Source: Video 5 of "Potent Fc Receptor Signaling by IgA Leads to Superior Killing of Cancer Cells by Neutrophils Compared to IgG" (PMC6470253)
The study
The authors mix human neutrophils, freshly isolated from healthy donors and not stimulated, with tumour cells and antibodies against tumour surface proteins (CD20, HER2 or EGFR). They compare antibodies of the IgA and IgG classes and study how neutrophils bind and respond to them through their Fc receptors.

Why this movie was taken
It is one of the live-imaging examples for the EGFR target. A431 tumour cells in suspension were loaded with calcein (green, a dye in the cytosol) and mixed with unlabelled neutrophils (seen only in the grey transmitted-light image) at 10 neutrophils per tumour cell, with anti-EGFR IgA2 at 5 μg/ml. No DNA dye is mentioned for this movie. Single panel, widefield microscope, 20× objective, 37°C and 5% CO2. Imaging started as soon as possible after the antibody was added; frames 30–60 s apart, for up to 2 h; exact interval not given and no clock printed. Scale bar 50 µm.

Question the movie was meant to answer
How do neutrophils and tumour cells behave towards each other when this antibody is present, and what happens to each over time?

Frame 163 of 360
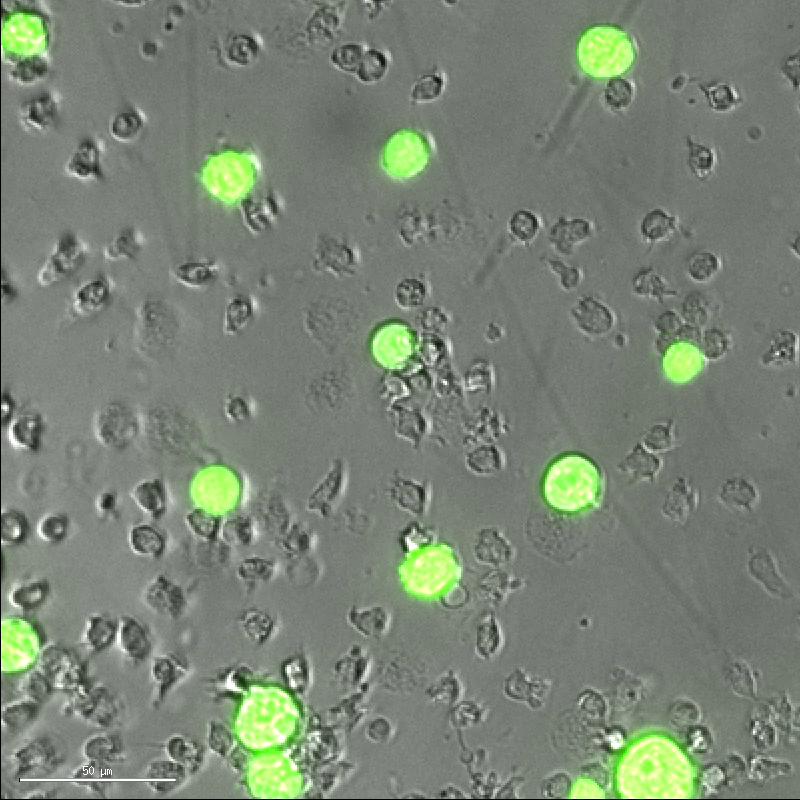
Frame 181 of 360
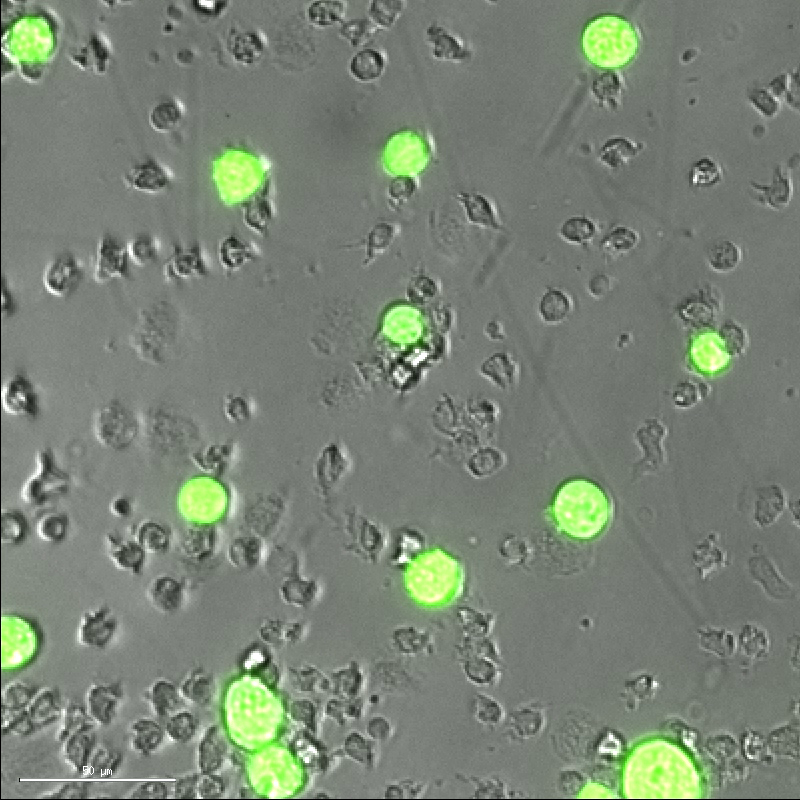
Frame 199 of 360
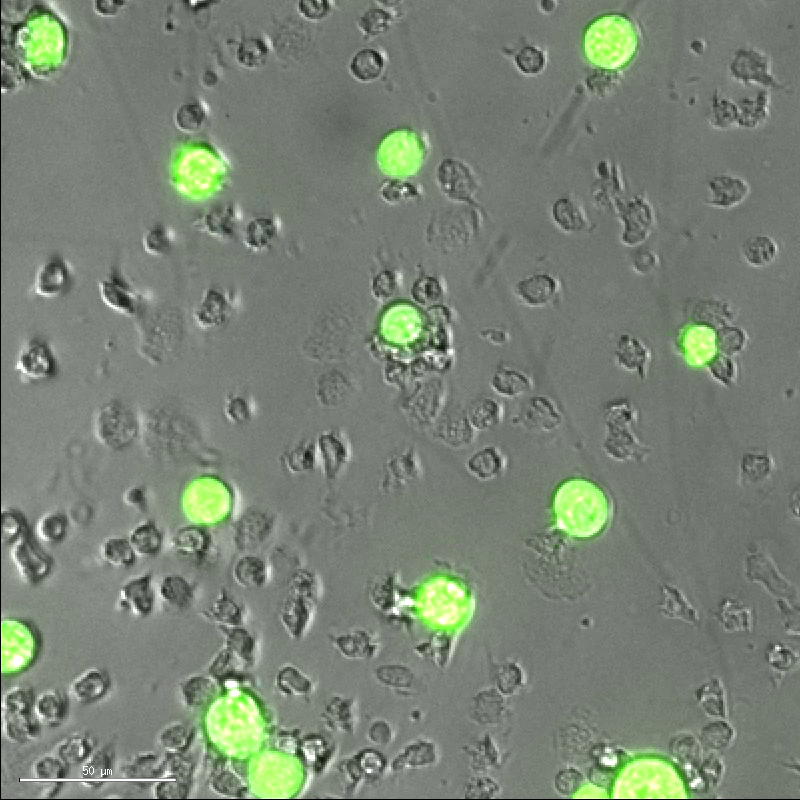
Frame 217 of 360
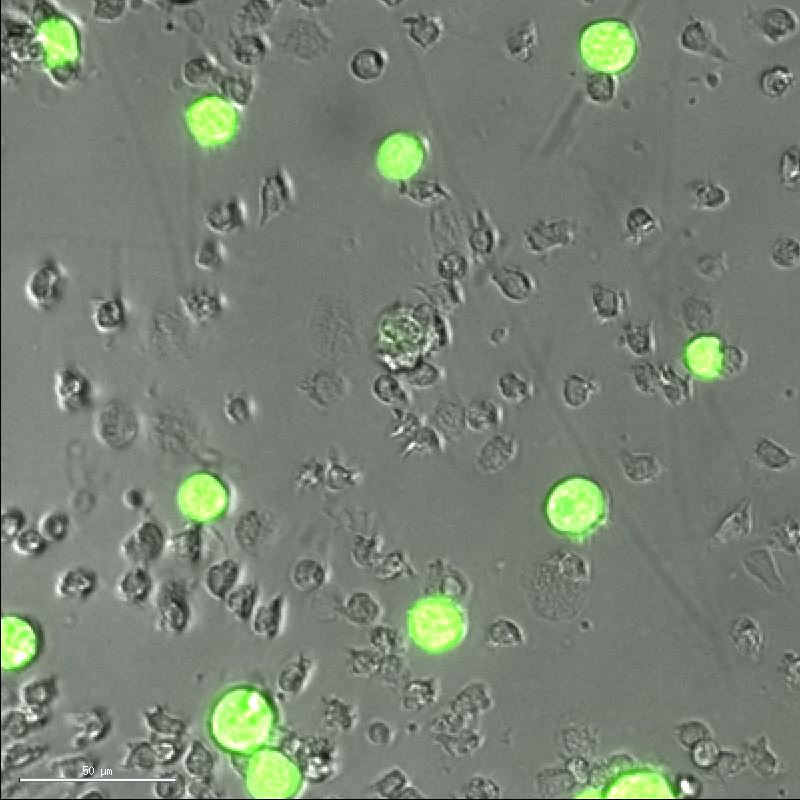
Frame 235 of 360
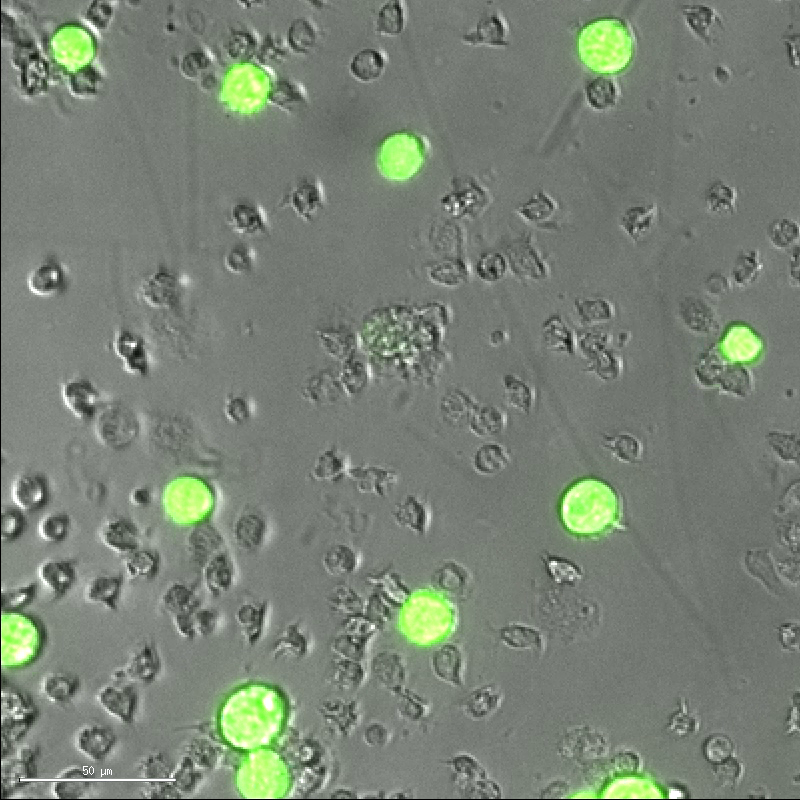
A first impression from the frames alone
All-or-none loss of calcein in the most persistently engaged target, with no visible gradual leak first. Frames: the cell is bright and compact at 216, and at the next exposure (217) only a rough body with faint patches remains, while every other target stays bright. Established: cytosolic calcein is held by an intact membrane. Inference: damage builds up silently until repair fails, so killing may behave like a threshold in a single cell rather than a slow leak. Most other targets tolerate tugging. Prior injury that also attracted neutrophils is the main alternative.

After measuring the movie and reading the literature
Neutrophil-covered tumour cell bursts, perhaps dimming first
A tumour cell crowded by neutrophils lost about four-fifths of its green dye between two pictures a minute apart, an event the authors already show as a killing; a less saturated readout suggests, but does not prove, that it dimmed slightly beforehand.

What cannot be tested here comes first: this movie has no death dye, no repair or calcium reporter and no matched IgG control, so the idea that damage builds up silently until repair fails stays untested.

What is seen is a burst. The file repeats each exposure six times, so frames 211-216 and 217-222 are two consecutive pictures, 60 s apart by the labels of Figure S1B. Between them the cell's green signal falls from 150.6 to 31.4 while neighbours stay bright, and its body turns from refractile to grainy. It was the most neutrophil-covered of eight tracked targets; the heavily covered lower-left pair was not measured.

Of four lysis events measured, all end within one or two intervals, but only two of four in a single one. Video 4's cell takes two (66, 36, 14). In Video 1 the right cell drops in one 30 s interval and the left in two, with sustained DNA dye only afterwards, apart from a brief small red patch in the right cell's drop frame.

'No gradual leak first' is not established. Green is clipped in about 70% of cell pixels. Red minus blue is unclipped in this cell and falls 0.76% per minute for 20 minutes, steeper than six of six comparison cells (-0.35 to +0.45). The size is uncertain: 12% against three averaged references, one of which rose, but about 5% against the cleanest one, and the cell brightened slightly in the first ten exposures. In Video 4 the lysed cell fell to 0.76, four usable neighbours to 0.90-0.96; an edge cell I excluded fell to 0.78. Video 1's cells fell 31-35% from their peak (23-25% from frame 1) against about 8% in the IgG movie, where cell shape and focus also differ. Occlusion by neutrophils could explain much of this.

The best explanation is lytic neutrophil killing, as the authors say. Coverage alone does not decide: a Video 4 neighbour at 0.80 survived while the lysed cell had 0.82. Prior injury remains open, because this cell was already covered in the first picture.

The source paper shows this very cell and minute as a killing. Lytic trogoptosis opposed by membrane repair is reviewed in PMC9319280, and additive damage is shown for T cells in PMC8410835. Only the possible modest dimming is unreported in what I read, and it needs raw data.

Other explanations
1. Missed exposure or splice: excluded; bystanders stay bright at 217. <1%.

2. Silent until rupture, earlier dimming optical: about 40%. For: loss only about 5% against topmid, and a rise in the first ten exposures. Against: steeper slope than 6 of 6 comparison cells; Video 4's lysed cell falls to 0.76.

3. Slow leak or bite-by-bite loss of cytosol, then rupture: about 35%. Leak and trogocytosis cannot be separated; no green was tracked into neutrophils. Video 4: lysed 0.76 against 0.90, 0.92, 0.93, 0.96 in four usable neighbours. Against: a fifth neighbour, 'top', fell to 0.78, nearly the same, without lysing; I excluded it because it was moving to the field edge. A sixth, 'leftmid' (0.54), was excluded because its slope has a large error and its sampled values stay at 116-125, which suggests lost tracking.

4. Pre-injured cell that attracted neutrophils: about 20% as main cause, compatible with 2 or 3. It is already covered in frame 1, and TO-PRO-positive cells occur in the IgG movie. Against: text says no lysis recorded with IgG (data not shown); low 51Cr controls.

5. Death set by contact alone: not supported. In Video 4 a neighbour with occupancy 0.80 survived, the lysed cell had 0.82. One measured lysis per A431 movie, so a threshold is untestable.

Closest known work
Nearest: PMC6470253 (source, opened): same cell and minute, reported as lysis. Left as new: only the possible dimming beforehand.

PMC9319280 (review, passages opened): trogoptosis as lytic/necrotic death after FcR-driven trogocytosis, with tumour cells resisting by membrane repair. Covers the damage-versus-repair idea; no single-cell dye kinetics in the passages read.

PMC8410835 (passages opened): T cells' sublethal membrane damage adds up over contacts until tumour cells die. Same logic, different killer and perforin mechanism.

PMC13605220 (passages opened): IgA/IgG neutrophil live imaging with swarming and propidium iodide; no calcein kinetics in passages read.

PMC9252436 (passages opened): neutrophil trogocytosis killing by flow cytometry.

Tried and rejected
Watershed area/intensity splits cells erratically. Out-of-focus halo has too few grey levels. Tracks that lost their cell or left the field were ignored in a check (left, midright, topleft, late right) and in a check (leftmid 0.54, top 0.78); the last of these speaks against the novel case if kept. A slope script crashed and was redone. The bottom-right large cell leaves the frame and is not counted as lysis. Not run, calls used up: Video 3 kinetics, coverage of the lower-left pair and bottom-right cell. Literature searches gave no closer paper, which is not proof of absence.

